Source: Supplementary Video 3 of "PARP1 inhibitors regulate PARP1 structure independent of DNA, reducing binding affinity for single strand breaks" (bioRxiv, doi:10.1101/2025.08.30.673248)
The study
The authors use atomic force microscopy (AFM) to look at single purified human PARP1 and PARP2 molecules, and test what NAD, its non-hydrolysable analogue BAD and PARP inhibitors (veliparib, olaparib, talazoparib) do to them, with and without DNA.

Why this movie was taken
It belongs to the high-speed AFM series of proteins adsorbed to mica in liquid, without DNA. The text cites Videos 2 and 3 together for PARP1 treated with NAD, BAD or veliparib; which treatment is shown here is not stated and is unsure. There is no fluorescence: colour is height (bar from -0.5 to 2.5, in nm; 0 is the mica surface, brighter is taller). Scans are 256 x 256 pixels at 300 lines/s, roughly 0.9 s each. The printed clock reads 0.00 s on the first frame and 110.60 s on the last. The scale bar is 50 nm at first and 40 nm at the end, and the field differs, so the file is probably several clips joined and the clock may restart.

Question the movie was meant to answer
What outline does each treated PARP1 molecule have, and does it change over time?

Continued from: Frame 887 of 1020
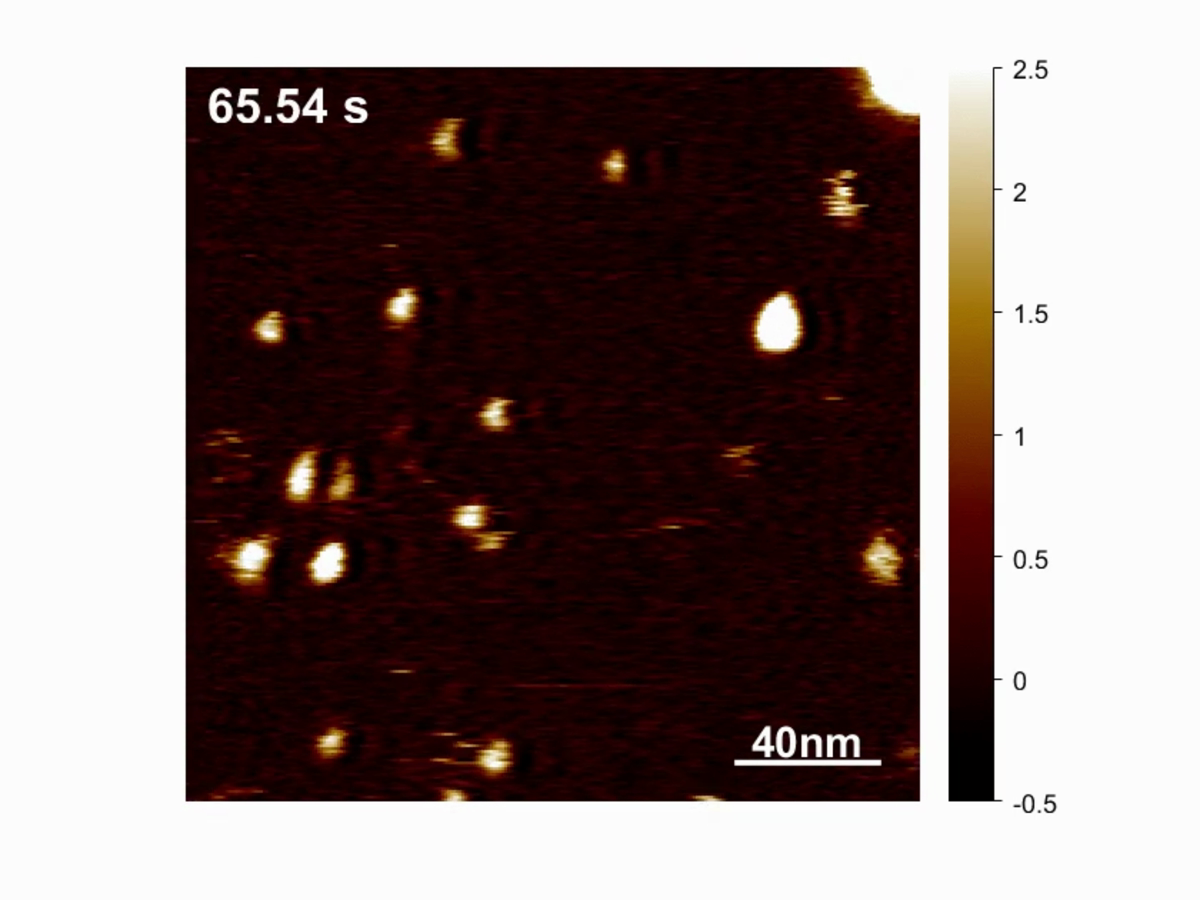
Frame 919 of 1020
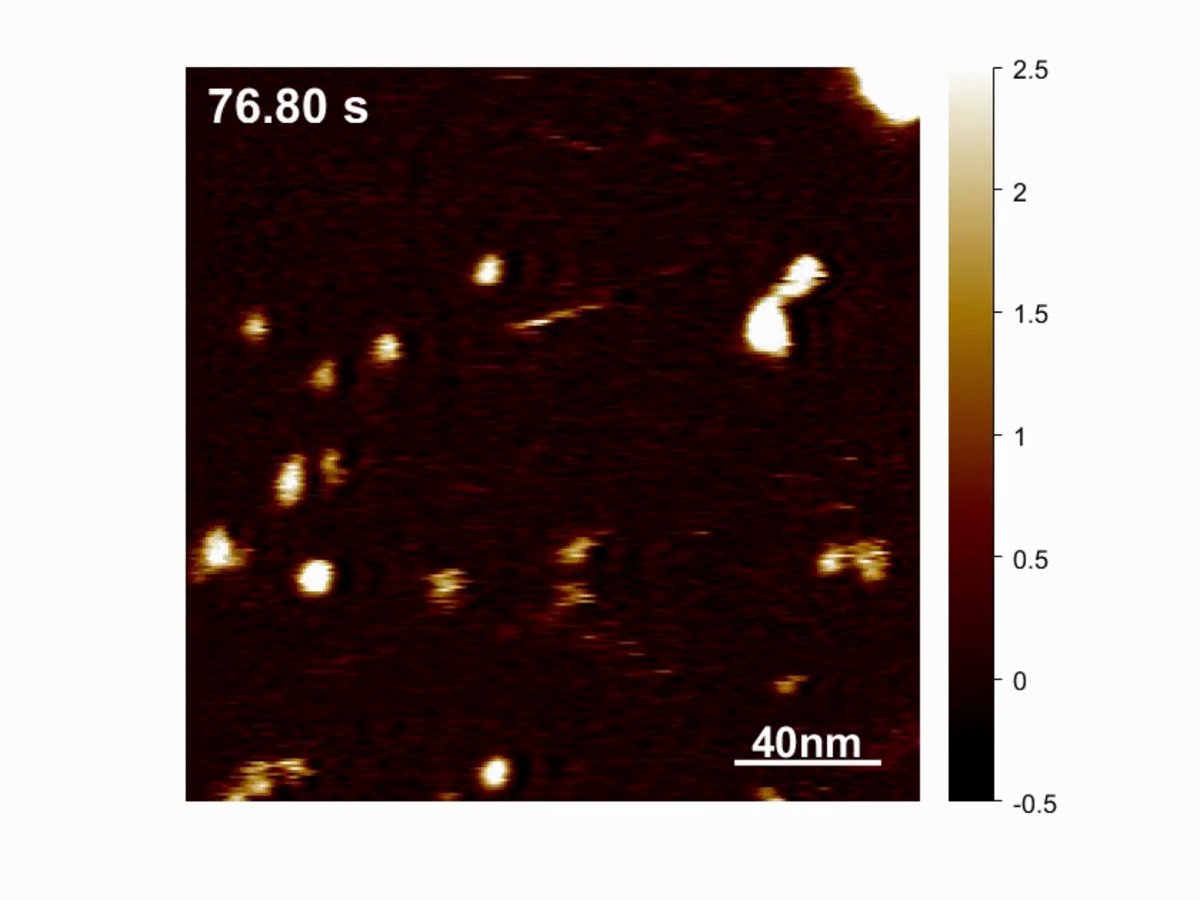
A protein repeatedly joins and leaves the large particle in the veliparib clip, so its outline changes by association and not by one PARP1 unfolding. A streaky molecule about 40 nm away at 65.54 s has probably moved in: a tall neighbour appears about 18 nm from the large body at 67.58 s. They touch at 70.66 s, look like one rod at 72.70 s, part to about 21 nm at 74.75 s, then end bridged. The large body keeps its own bulk throughout, which supports weak contact, although the final bridge could be an extended domain or linker.

The best single-molecule candidate stays round and at the height limit, about 27 nm from its elongated neighbour, which keeps its companion. The right-edge protein broadens, then shows two lower lobes from 72.70 s, about 11 nm apart at the end. Lasting three sampled scans, this could be domains opening, but a mobile particle was nearby and may have joined. Veliparib therefore coexists with both stable compactness and transient contacts.

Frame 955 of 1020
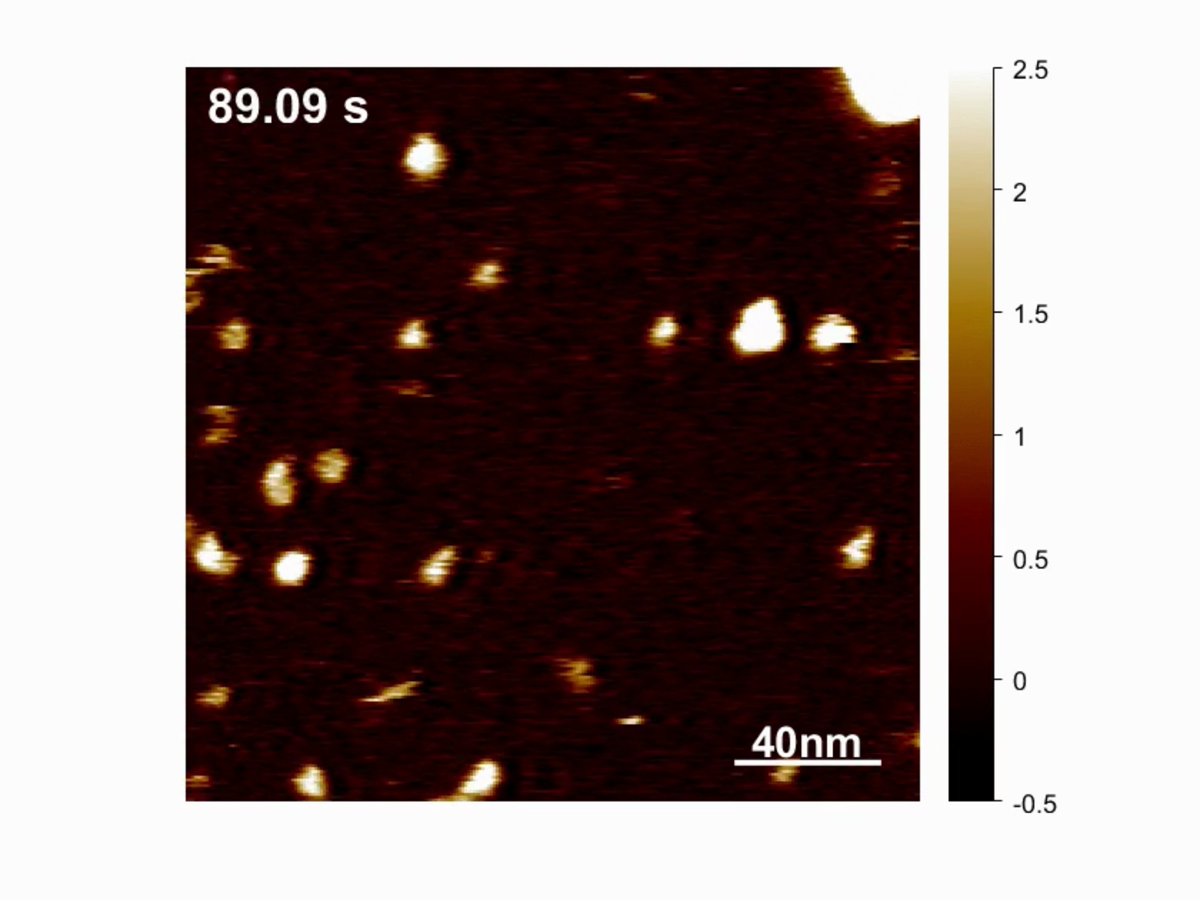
The bridge from the last note now looks like contact between proteins, not one PARP1 stretching a domain or linker. The large particle and its neighbour merge into one rod-like outline by 82.94 s, separate by 87.04 s, and stand about 20 nm apart at the end. The neighbour leaves as a substantial particle, and a smaller protein that has hovered on the other side since 78.85 s also ends separate, about 26 nm away.

The best single-molecule candidate stays round and at the height limit despite moving several nanometres. The elongated protein and its companion touch at 78.85 and 87.04 s but end about 15 nm apart; their long association could mean a flexible linker or simply nearby pinning. The right-edge protein loses its second lobe by 80.90 s and remains single, through repacking or a partner leaving.

Near the top, streaky material at 84.99 s precedes a tall compact particle, probably a mobile protein becoming anchored. Veliparib permits these exchanges, but its effect on packing remains untested.

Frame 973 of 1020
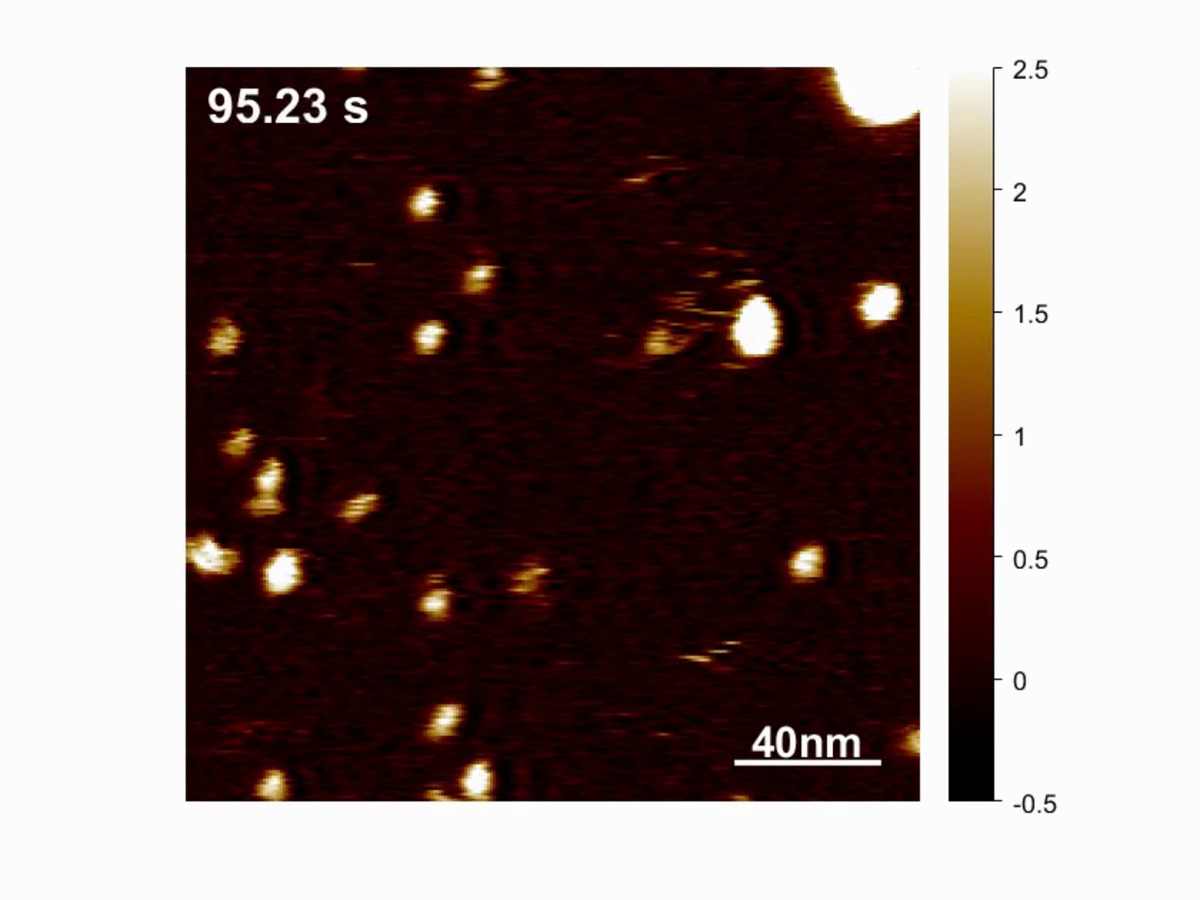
The large particle in the veliparib clip loses its partner, confirming that their bridge was a reversible contact between proteins. The tall neighbour moves from about 20 to 34 nm away, looks ragged at 92-93 s, then ends compact, about 11 nm across. The smaller protein on the other side comes within about 17 nm at 91.14 s, then returns to about 27 nm with streaks between them, probably rapid movement or weak contact.

The best single-molecule candidate stays compact. The right-edge protein briefly spreads at 91.14 s, then is compact after moving about 14 nm, which fits motion during the scan as well as domain opening.

The tall protein near the top was not firmly anchored, as I had suggested: it gives way to low streaky spots at 92.16 s, leaving a smaller particle about 12 nm lower. The elongated protein's companion can no longer be told from nearby newcomers, weakening the linker idea.

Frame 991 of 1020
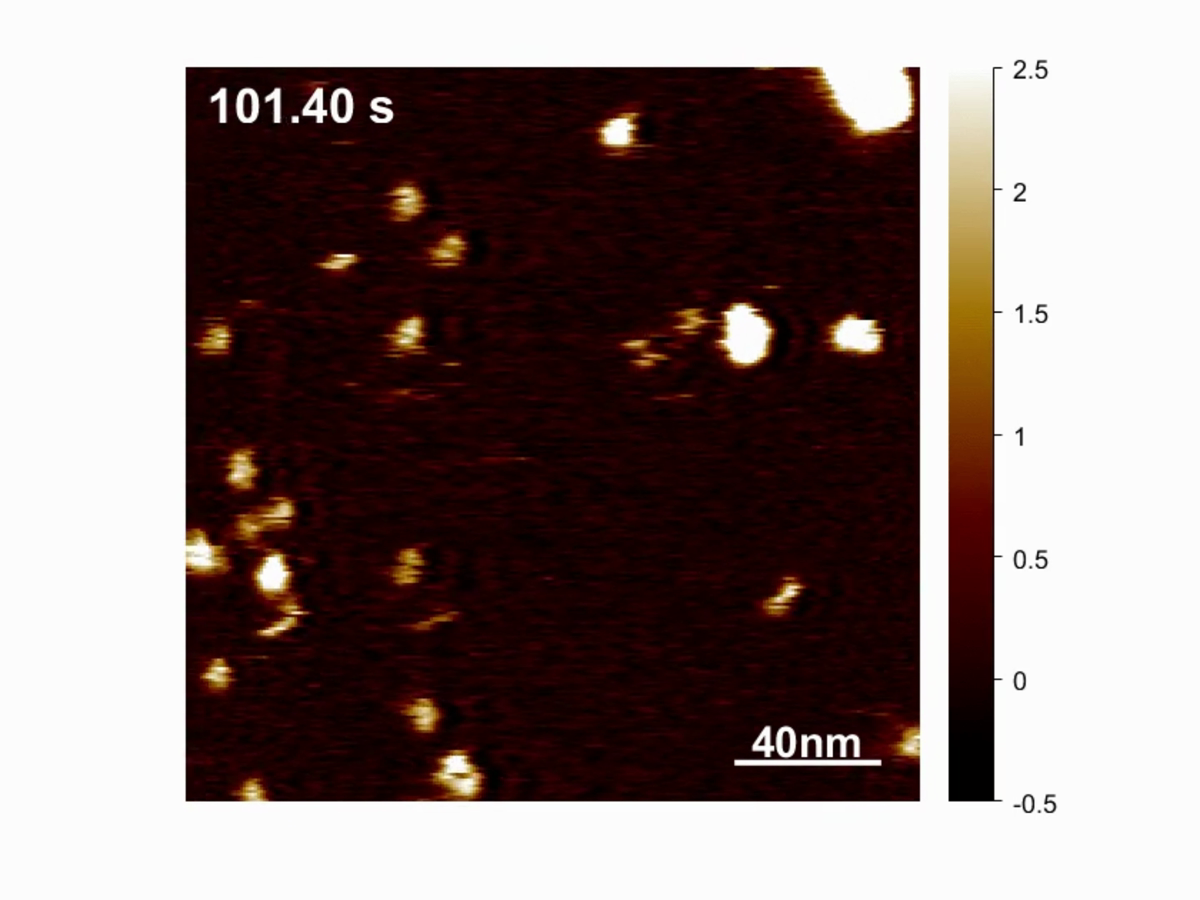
The small protein beside the large particle keeps visiting without staying, which fits weak, reversible contact in the veliparib clip. It lies about 23 nm away at 96.26 s. A bump appears on the large body at 97.28 s, but the body is smooth again by 99.33 s, with a small protein about 37 nm off. Low, broken spots return to that side at the end, probably a mobile protein caught in mid-motion.

The elongated protein and its companion also rearrange, from an irregular cluster at 97.28 s to a chain about 22 nm long at 99.33 s, then separate spots. A flexible PARP1 could do this, but newcomers make loosely associated proteins at least as likely. The best single-molecule candidate itself acquires a tail at 97.28 s, stretching its outline to about 22 nm; by 98.30 s the tail is a separate spot some 15 nm below and the candidate is compact again. This looks like a neighbour touching and leaving, not a domain swinging out.

The right-edge protein ends lower and narrowly two-lobed, after moving about 12 nm; one scan cannot separate opening from motion. Near the top, streaks precede another tall compact protein, probably a mobile protein pausing.

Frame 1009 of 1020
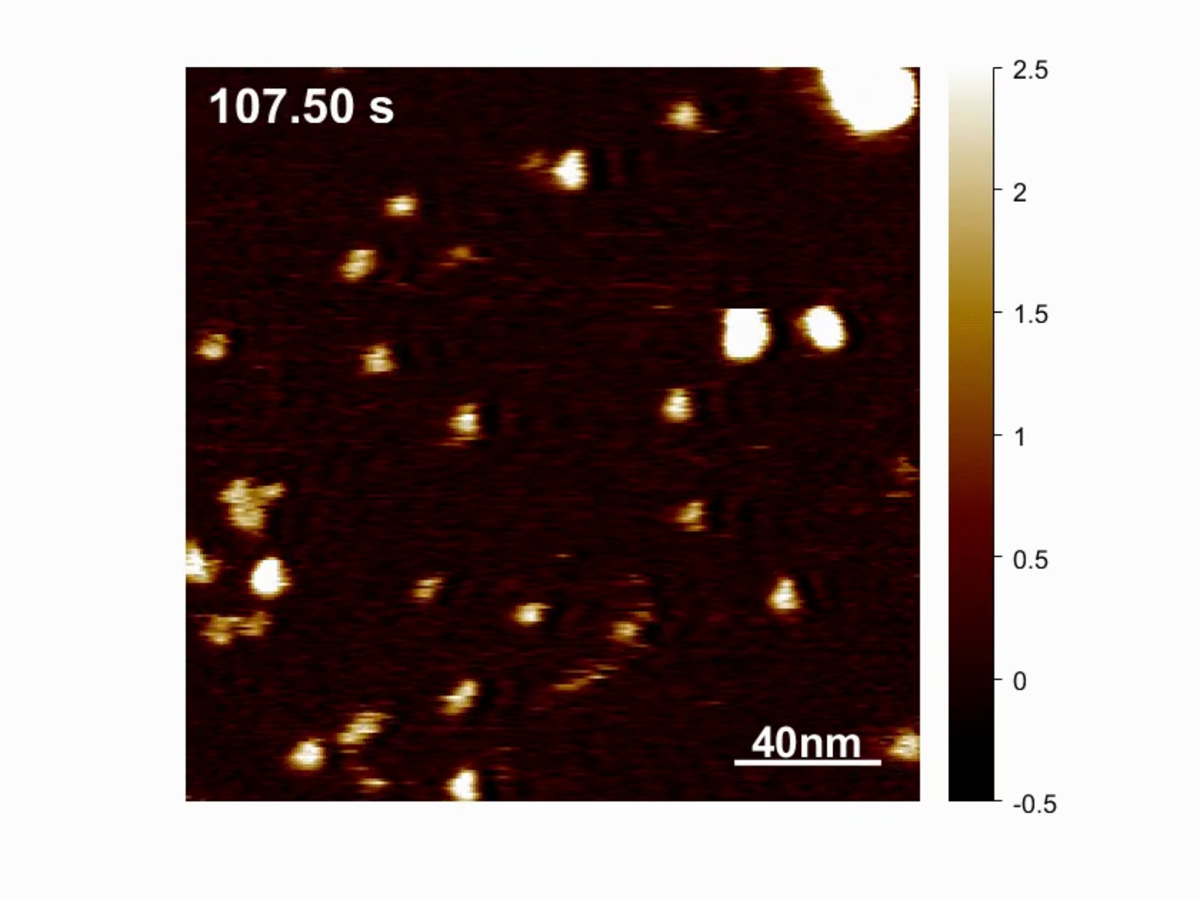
A chain in the veliparib clip forms between two proteins already visible as separate spots, which favours association over one PARP1 opening. Below centre, these spots, about 13 nm apart at 103.4 s, probably become the roughly 23 nm chain at 104.4 s; it then resolves into two lobes and is gone by 107.5 s.

The best single-molecule candidate is crowded too: material on both sides stretches its outline to about 20 nm at 103.4 s, yet it ends round and at the height limit. Departing neighbours explain this most simply, though domains briefly swinging out cannot be excluded. The elongated protein and its companion gather into a broad, irregular cluster.

The large particle's tall neighbour returns from about 30 to 22 nm without touching; the large body's flat top is probably a jump during the scan. The right-edge protein is compact from 103.4 s, so its two-lobed outline was passing. The tall protein near the top slides about 16 nm while compact.

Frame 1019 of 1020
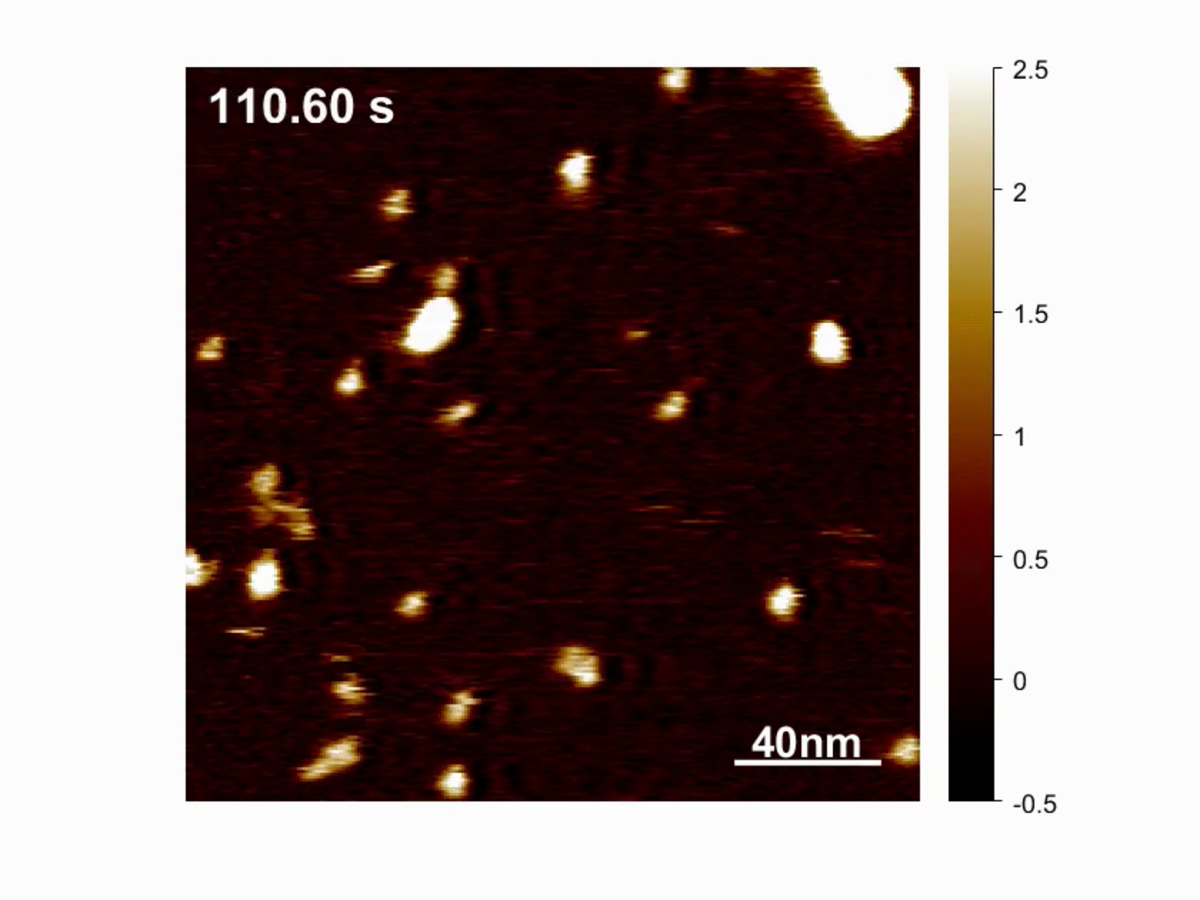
The bulky protein body in the veliparib clip changes place as a unit, as its cut-off flat top one scan earlier had suggested. Its old site is empty by 108.5 s, and a body of similar footprint, about 190-210 nm², sits about 85 nm away. A hop through solution or a push from the tip would explain this, though exchange with another cluster is possible. Its tall compact neighbour stays behind, so the two were not stably bound. At the new site a smaller protein touches the body from 109.6 s.

The best single-molecule candidate stays compact and tall almost in place. The cluster above it comes apart: two lobes and a separate spot about 17 nm away at 109.6 s, then a low, branched arc. Loosely associated proteins fit this, but one flexible PARP1 is not excluded.

With veliparib and no DNA, compact molecules can persist for nearly two minutes beside changing outlines and passing contacts. The previous clip, also veliparib, behaved similarly, so this mixture is reproducible under the drug. It is not evidence of a veliparib effect, because this movie contains no untreated PARP1.

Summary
PARP1 senses DNA breaks through flexibly linked domains. In other work, DNA binding assembles these domains and loosens the helical domain (HD) over the NAD pocket (PMC7913765). Here, without DNA, single proteins drift, dwell and meet on mica. Title cards label all three clips (3A, 3B, 3C) as PARP1 treated with veliparib.

Clip 3A (frames 61-269, about 0-88 s), not described in the notes, shows the same mixed population becoming crowded. In 3B (0-128 s), two tall PARP1 candidates stay compact, about 11-13 nm wide. Their separation goes from 107 to nearly 120 nm, then falls to about 63 nm by roughly 55 s and mostly holds. An upper-left particle opens and closes repeatedly between about 92 and 128 s, while a bulky rod forms, briefly breaks up at 108.8 s and later shortens and broadens.

In 3C (clock restarted, 0-110.6 s), one candidate stays compact and tall except when neighbours touch or crowd it, at 48, 97 and 102-105 s. A large body briefly gains a visitor at 53 s, binds and releases a neighbour at 67-87 s, then probably hops about 85 nm by 108.5 s. Visible protein roughly doubles in every clip, probably by adsorption. Weak contacts explain many outline changes; domain movement remains possible for some.

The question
The movie answers for veliparib. The firmest PARP1 candidates are compact, round to oval, 10-13 nm wide with tip broadening, and at the 2.5 nm height limit. They hold this for about two minutes (frames 331-629; frames 695-1019). Others change between compact, two-lobed and elongated within one or a few scans (frames 547-631 and 851-1009), but joining, parting or motion during the scan could often cause this. Because the fields share one treatment, the mixture is reproducible.

The movie cannot say what veliparib does, since it has no untreated control. In the paper's other clips, untreated PARP1 is often two-lobed or elongated (clips 1C and 1D) but can also stay compact (1F). Elongated outlines, more than 1.6 times longer than wide, make up about 17-29% of isolated particles in the veliparib clips, about 30% in one NAD clip, and from 5% to over 80% across three untreated clips with only a few molecules each. That allows slight compaction with continued flexibility, but does not prove it, because scan size and crowding differ. Height saturation also hides changes within the tallest molecules.

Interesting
1. One upper-left particle repeatedly spreads into low lobes and recompacts (frames 547-631). This could be PARP1 domains unpacking and repacking, and untreated molecules in another clip show similar paired lobes. I am moderately unsure, because two bound fragments would look similar. Faster scans of sparse protein, volume measurements and a cross-linked or domain-deleted PARP1 would test it.

2. Proteins touch, bridge and part without lasting union (frames 595-631; frames 845-973). PARP1 may associate weakly without DNA. I am fairly sure contacts occur, but not that they are specific, since mica crowds proteins. Varying concentration and salt, with mass photometry or two-colour single-molecule binding in solution, would separate association from crowding.

3. Particles of very different size coexist: low, 8-9 nm ones, compact tall ones, and the rod and large body, whose footprints of about 155 and 200 nm² overlap those of untreated PARP1 (roughly 100-220 nm²). The bulky ones may therefore be single spread molecules and not clusters, and the smallest may be fragments or partly adsorbed protein. I am sure of the mixture but not its cause. Gel and mass analysis of the sample, plus AFM of purified fragments and of PARP1 on a different surface, would identify them.

